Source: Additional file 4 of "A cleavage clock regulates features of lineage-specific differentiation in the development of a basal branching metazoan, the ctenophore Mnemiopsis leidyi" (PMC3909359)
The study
The authors block cytokinesis in early embryos with cytochalasin B, which inhibits actin polymerization, at chosen cleavage stages. They then ask what the arrested blastomeres can still do, looking at two cell types: cells bearing comb plates (in normal animals, paddles of many motile cilia used for swimming) and light-producing photocytes.

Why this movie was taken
It is a live close-up of part of one cytochalasin B-arrested embryo, one of three such movies of different arrested embryos. Single panel, DIC transmitted light, grey scale; no fluorescent marker or label. The large rounded bodies are blastomeres of the arrested embryo. The stage of arrest and age at filming are not given for this specimen. The methods give five to ten images per second for live imaging of this kind; no clock or scale bar is shown.

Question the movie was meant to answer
Does a blastomere of a cleavage-arrested embryo show visible signs of differentiation at its surface, and if so, what do they look like and how do they behave over time?

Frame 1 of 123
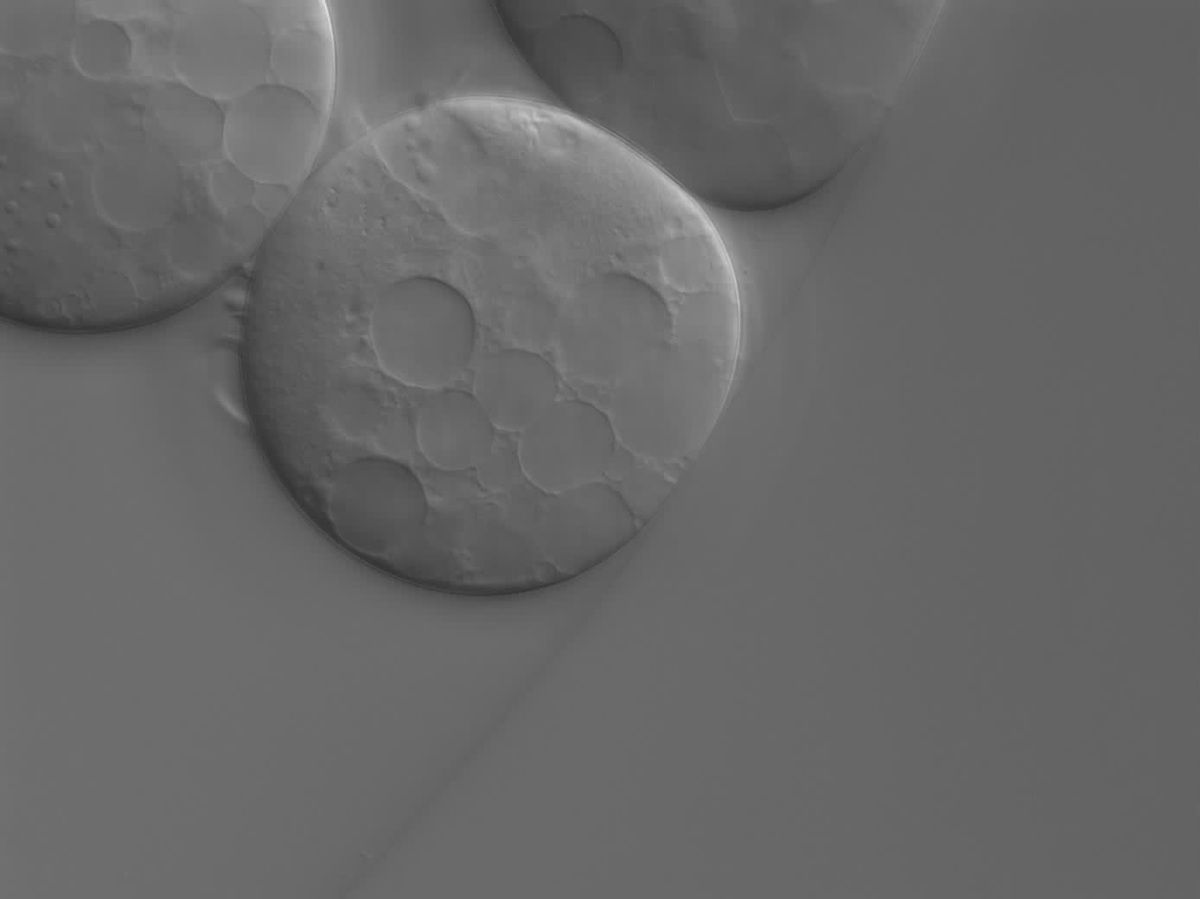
These ctenophore blastomeres have lost cytokinesis: cytochalasin B blocks the actin assembly their cleavage furrows need, so each remains a large, rounded cell. The central blastomere is packed with smooth spheres, probably yolk inclusions of the endoplasm, while more finely granular cytoplasm lies beneath the flank near its neighbour.

In normal *Mnemiopsis*, cleavage parcels out developmental potential. Comb plates arise mainly from the e1 and m1 micromere lineages, whose polster cells each grow many long motile cilia that beat together as a swimming paddle. Photocytes come from the 2M macromere lineage. The experiment asks whether a blastomere that stops dividing can still carry out such a programme. Cilia are a telling readout because their axonemes are built from microtubules, which cytochalasin does not directly target.

The central blastomere already bears surface specializations: a small rounded knob and short, blurred projections stand on its flank just below the contact with the neighbouring cell, a longer, curved process lies a little farther along, and a faint process leans off the upper edge. The lower and far margins look bare. The slender, clustered processes suggest cilia or small ciliary bundles, so this blastomere has probably begun comb-plate-like differentiation. A single frame cannot show beating, however, and actin-disturbed membrane protrusions remain possible until the projections' movement is seen.

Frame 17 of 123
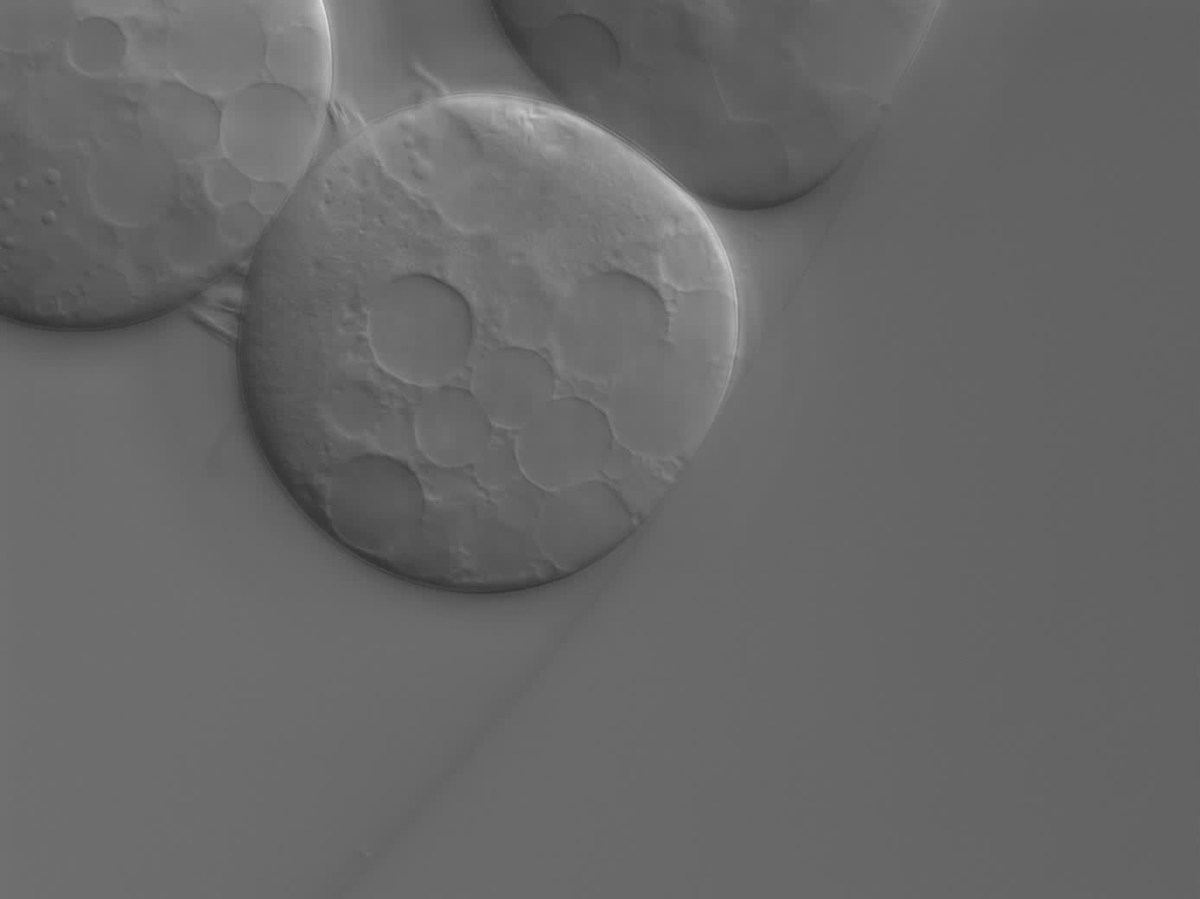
The arrested blastomere carries motile cilia at several separate sites. Below its contact with the left-hand neighbour, a bundle of strands folds against the flank (frames 4–5), swings out of the focal plane (6), reaches toward the neighbour (7), is gone again (8–9), refolds (10) and is opening outward once more at 16–17. Similar postures recur while the cell body stays nearly still, which fits beating driven from within the cilia, probably by dynein sliding axonemal microtubules, better than drifting or actin-based protrusions. The rounded knob stays in place whenever the bundle clears, so it is a fixed bump near the ciliary bases rather than shortened cilia.

The curved process farther along the flank is a second tuft: it meets the surface at its own base and is in view together with the bundle at frames 3, 10 and 16. It also swings the other way, as a faint shadow away from the contact at 7, 11, 15 and 17. A short row of fine tips off the flank (5, 6, 14) shows several cilia aligned side by side. Other cilia fold and open in the upper cleft, and the upper-edge process rises into an S-shaped bend by 17. The aligned strands suggest comb-plate-like cilia, though no complete paddle is evident. Postures change within one or two frames, so beat frequency and stroke direction cannot be read.

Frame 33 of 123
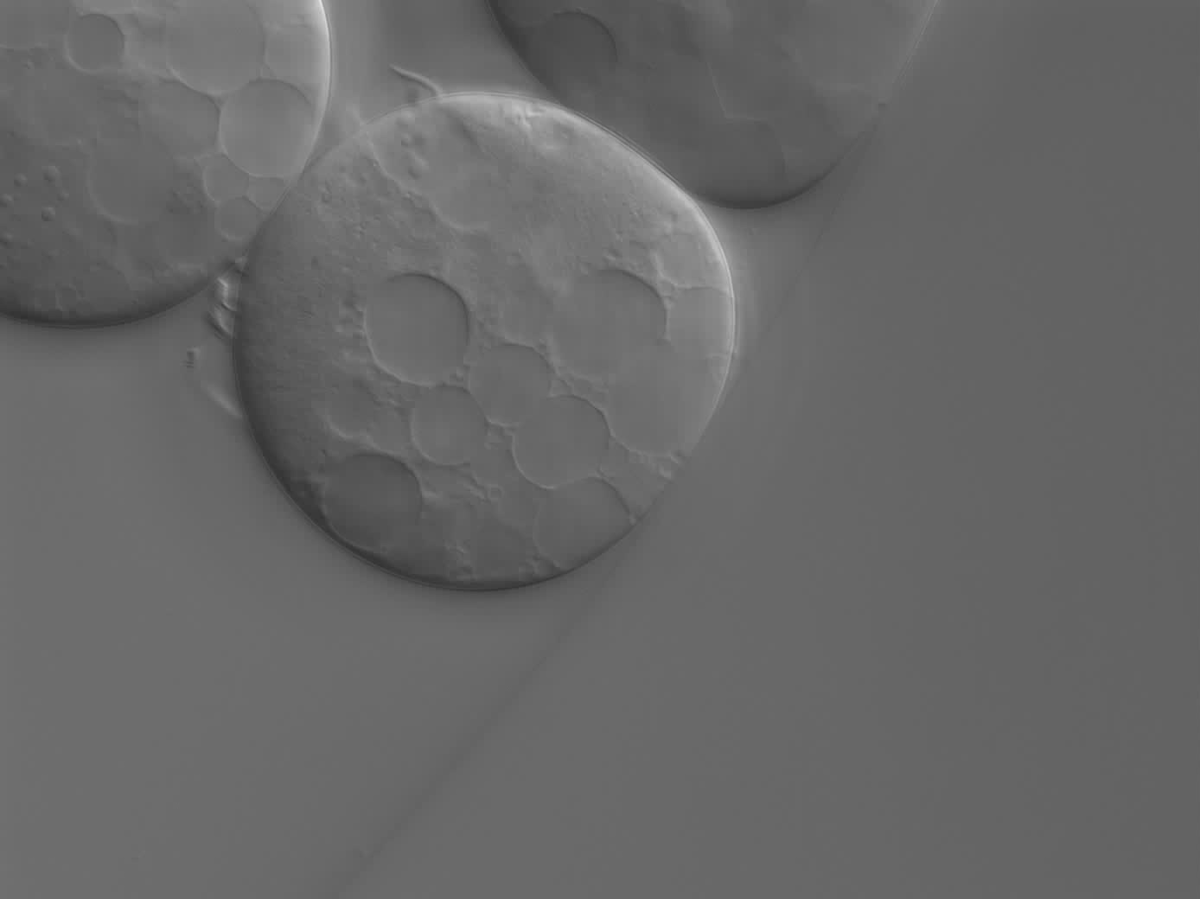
The arrested blastomere's cilia keep beating, each site on its own timing. Below the left contact, the bundle folds against the flank (frames 18–19), swings out of view (21–22), reaches toward the neighbour (23), folds (24–25), disappears (26–27), opens and folds (28–29), disappears (30) and folds again (32–33). Such return without decline indicates sustained, ATP-driven axonemal bending. Postures recur every three to five frames, but that may be an alias of a faster beat: comb cilia of a related ctenophore can reach about 20 Hz (PMC10272528), above the imaging rate.

The upper-edge process does not follow the bundle. It stands out in an S-shaped bend with the bundle folded at 19, 25 and 33, but also with the bundle gone at 21, 26 and 27, and it leans away with the bundle in view at 28. The two sites are therefore not locked together.

The farther flank tuft keeps its own base, clear beside the folded bundle at 18, 25, 29 and 33. The row of fine tips returns at 18, 30, 32 and 33; at 18 and 32 it runs into the farther tuft, so it is probably made of that tuft's outer ends, although at 30 the tuft's shadow lies on its other side. The yolk-like spheres barely shift and no furrow forms: this motility needs no ongoing cleavage.

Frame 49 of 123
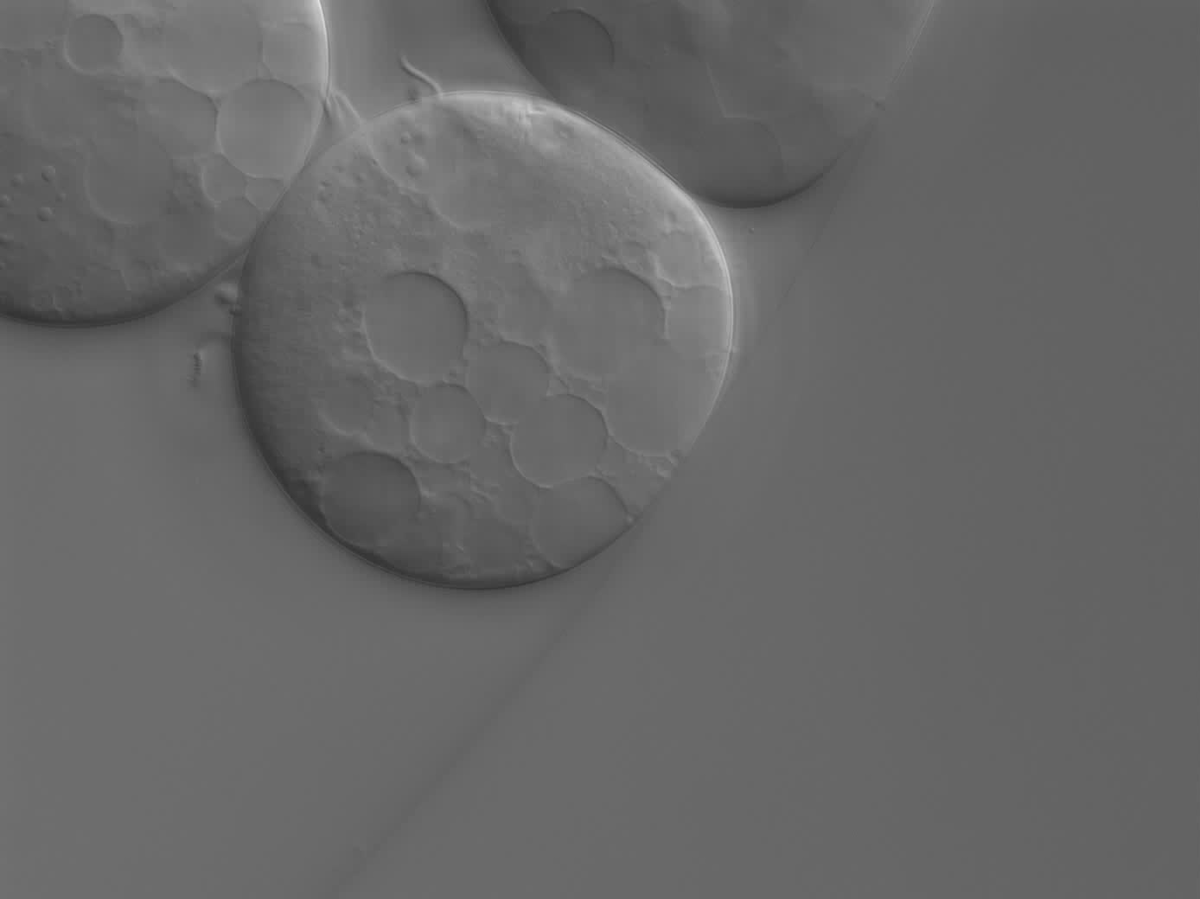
The cilia on the arrested blastomere keep beating, and its ciliary sites remain unlocked from one another. Below the left contact the bundle stands angled outward (frames 35–36), leaves view (37), folds (38–39), clears for several frames to expose the knob (41–43), reaches out to the neighbour (44), folds (45–46), opens (47–48) and is gone at 49. The process on the upper edge leans away at 46 although the bundle is folded as at 33, and stands out as an S-shaped bend at 49 when the bundle has cleared. These sites probably beat independently, each driven by its own axonemes.

Several fine cilia work in the upper cleft between the blastomeres, folding into short loops at 41 and stretching up to the neighbour's rim at 40, 42 and 44; they appear to rise from the central blastomere's shoulder, though the neighbour cannot be excluded. In normal comb plates, neighbouring cilia are joined laterally into a stiff paddle (PMC4021642). Here cilia move together locally, but the scattered tufts suggest differentiation without full comb-plate organisation. The row of fine tips off the flank at 44 and 49 is probably a set of aligned cilia cut by the focal plane.

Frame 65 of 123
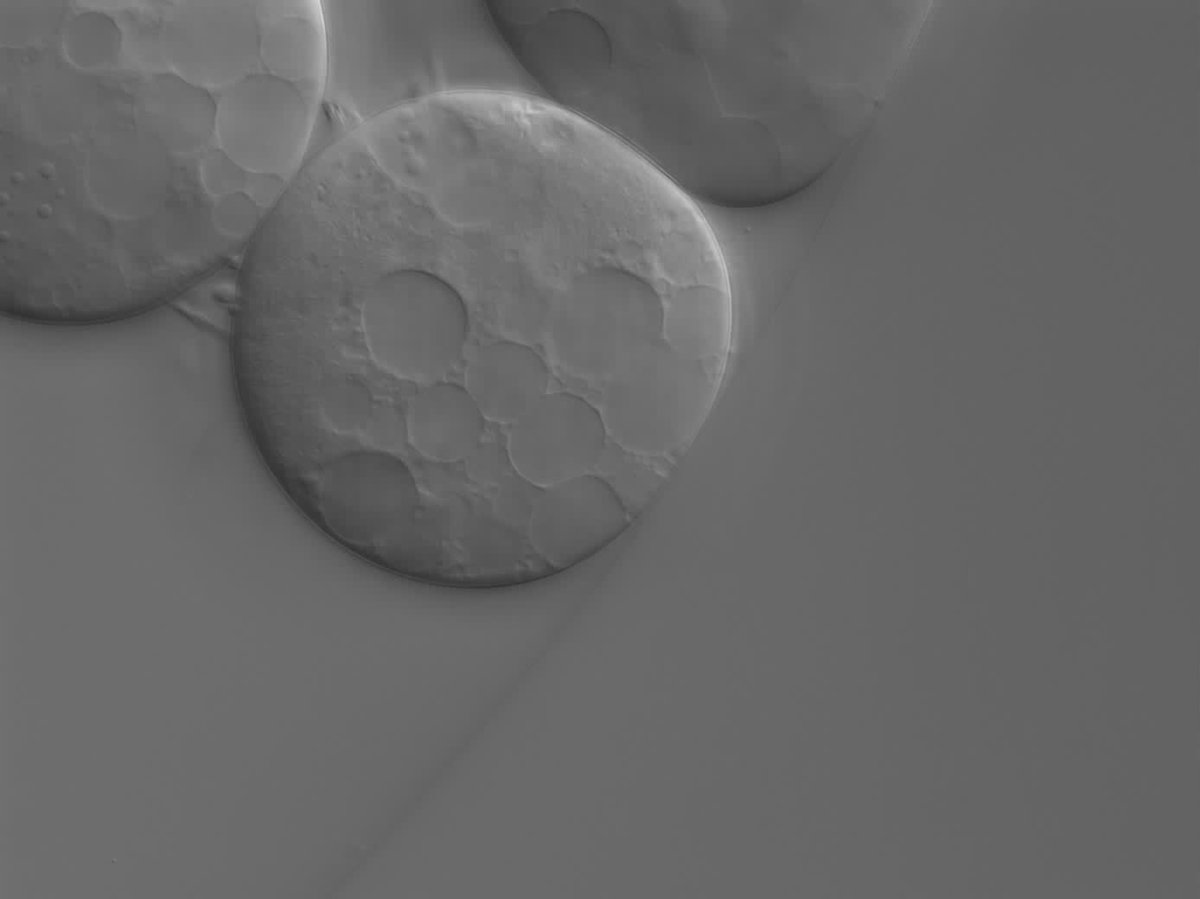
The arrested blastomere's left flank keeps two ciliary groups beating, and the bundle changes posture almost every frame. Below the contact it folds against the surface (frames 52–53), swings out of view and leaves the knob exposed (54–55), folds (56), shows only faint outstretched strands (57–58), folds (59), stretches out (60), returns through a half-open posture (61–62) to a fold (63), and reaches to the neighbour's surface at 64–65. The row of fine tips stands off the flank with the bundle folded (56, 59, 63) and outstretched (60), as it did beside the cleared bundle at 49. That return to the same place favours tethered cilia crossing the focal plane over debris, and the side-by-side tips suggest several cilia moving as one sheet. The farther tuft is seen at its own base at 54, 56, 58 and 61–62.

On the upper edge, the process stands out in an S-shaped bend at 54 but is out of view at 57–58, although the bundle is away from the flank in all three frames. This strengthens the case for loose or absent coordination between sites, as expected if each tuft bends its own axonemes without a plate-wide coupling. The blastomere still forms no furrow, and its yolk-like spheres hold their arrangement.

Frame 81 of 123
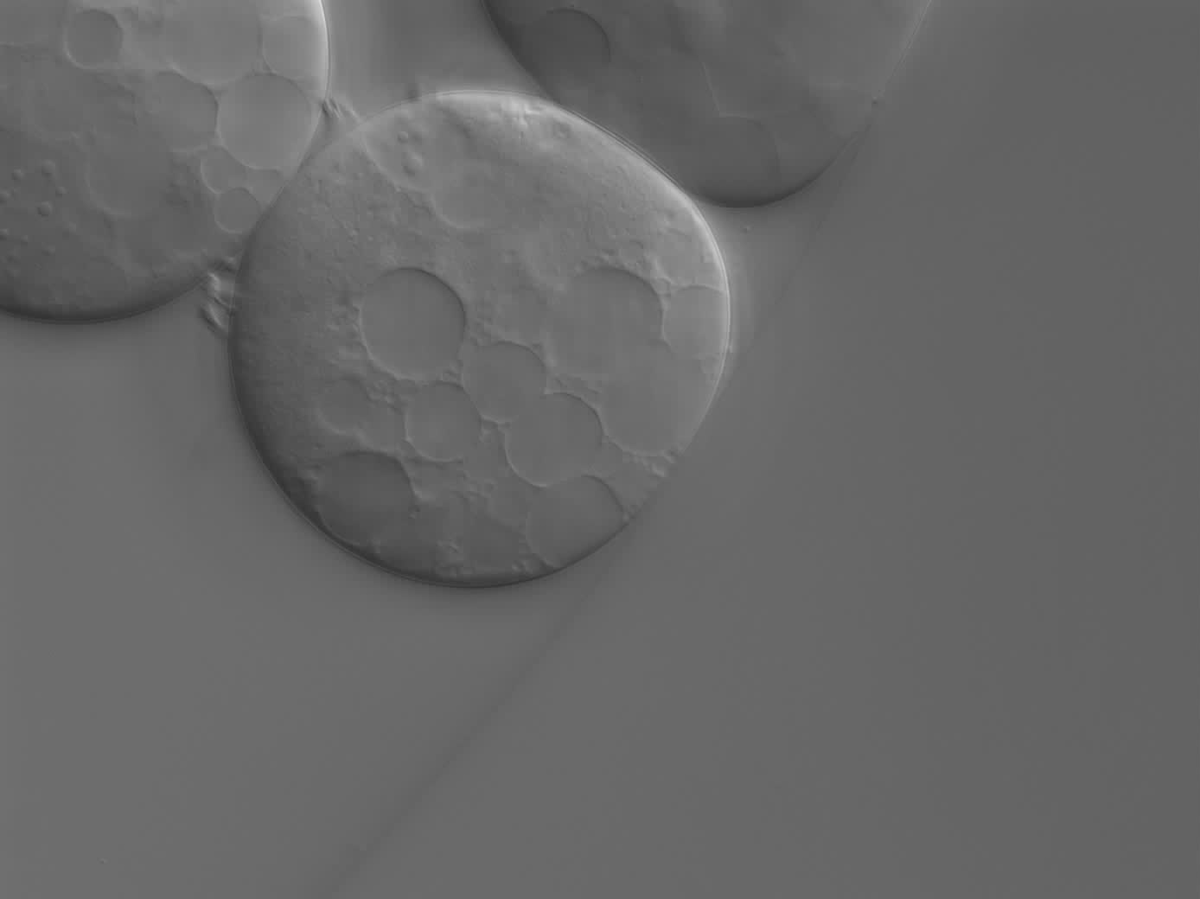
The arrested blastomere keeps its cilia beating, and its tufts still keep different time although they appear to share one cell. Below the left contact the bundle swings in from its outstretched posture to fold against the flank (frames 66–68), opens (69), leaves view (70), reaches out (71), folds (72), leaves view (73–74), folds (75–76), is gone or reduced to faint outstretched strands (77–78) and is caught folded in three successive frames (79–81). On the upper edge, the long process stands out in an S-shaped bend with the bundle folded at 68 and 75 and with it swept away at 74 and 78, yet leans out of focus with the bundle gone at 70 and folded at 76 and 79–81. Every pairing occurs.

If these tufts share one cytoplasm and membrane, a common voltage or calcium signal is not locking their phase; timing is probably set locally by each tuft's axonemes. Within the bundle, several strands fold together, so local coupling, by fluid or by links between cilia, persists. The farther tuft is visible at its own base with the bundle folded (66, 68) and gone (74, 78), so it too is not tied to the bundle. The yolk-like spheres keep their arrangement and no furrow forms.

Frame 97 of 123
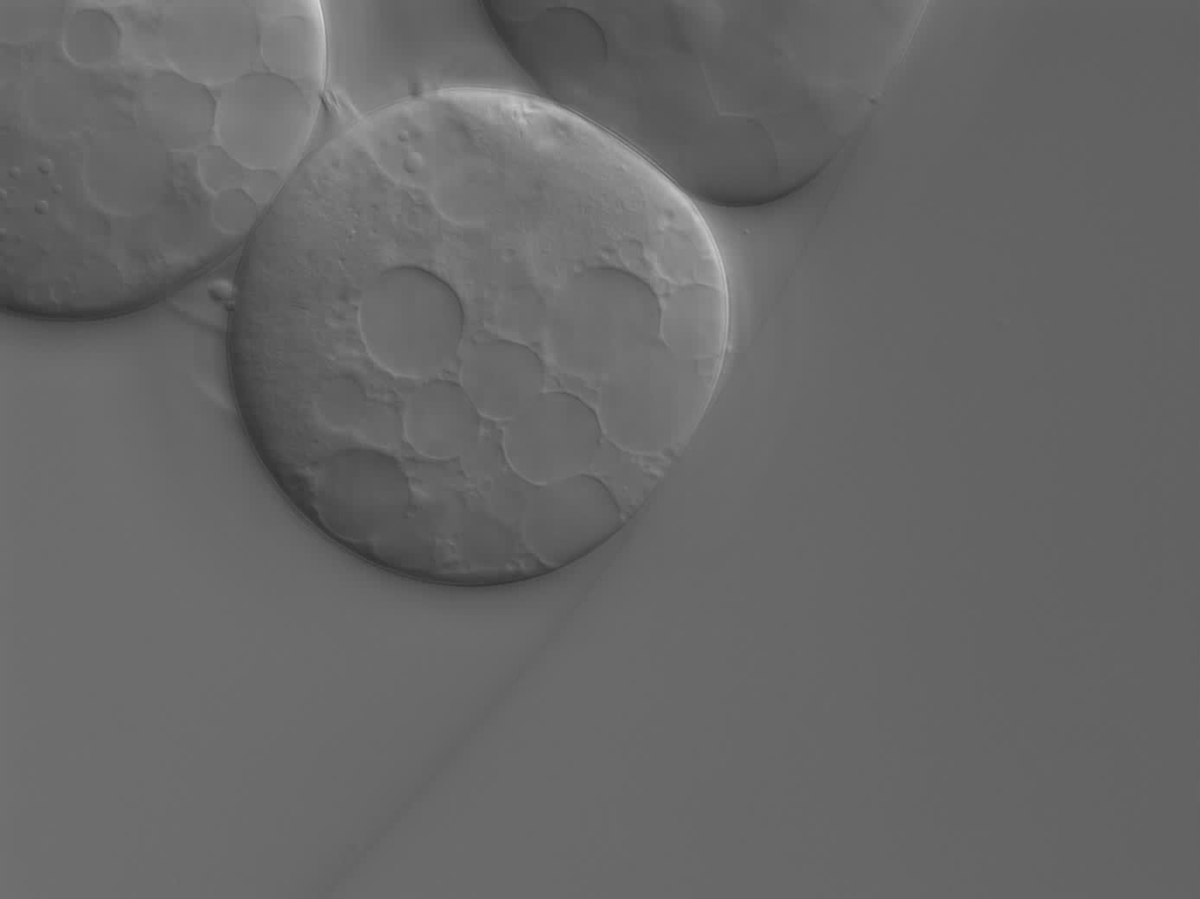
The arrested blastomere goes on beating its cilia, and the two left-flank groups again move without a fixed relation. Below the contact, the bundle opens (frame 82), leaves view (83), folds (84–85), stays out of the focal plane through 86–90, reappears as faint outstretched strands (91), reaches the neighbour (92), folds (93–95), clears (96) and is extended as faint strands by 97. The run of frames without the bundle need not be a pause, because a beat close to a multiple of the imaging rate could be caught repeatedly at one phase. The farther tuft is visible with the bundle gone at 88–90, folded at 93–95 and extended at 97, supporting separate local control of the axonemes. On the upper edge the process leans toward the left neighbour at 85–86, stands upright at 90 and is otherwise faint and tilted away.

The rounded knob stays beside the flank whenever the bundle clears, even when thin strands extend past it. Its outline is crisper than before but it has not grown, so it is probably coming into better focus. A bleb from a cortex weakened by cytochalasin is one possibility; thickened ciliary bases are another.

No furrow forms and the yolk-like spheres keep their arrangement, so motility persists without division resuming.

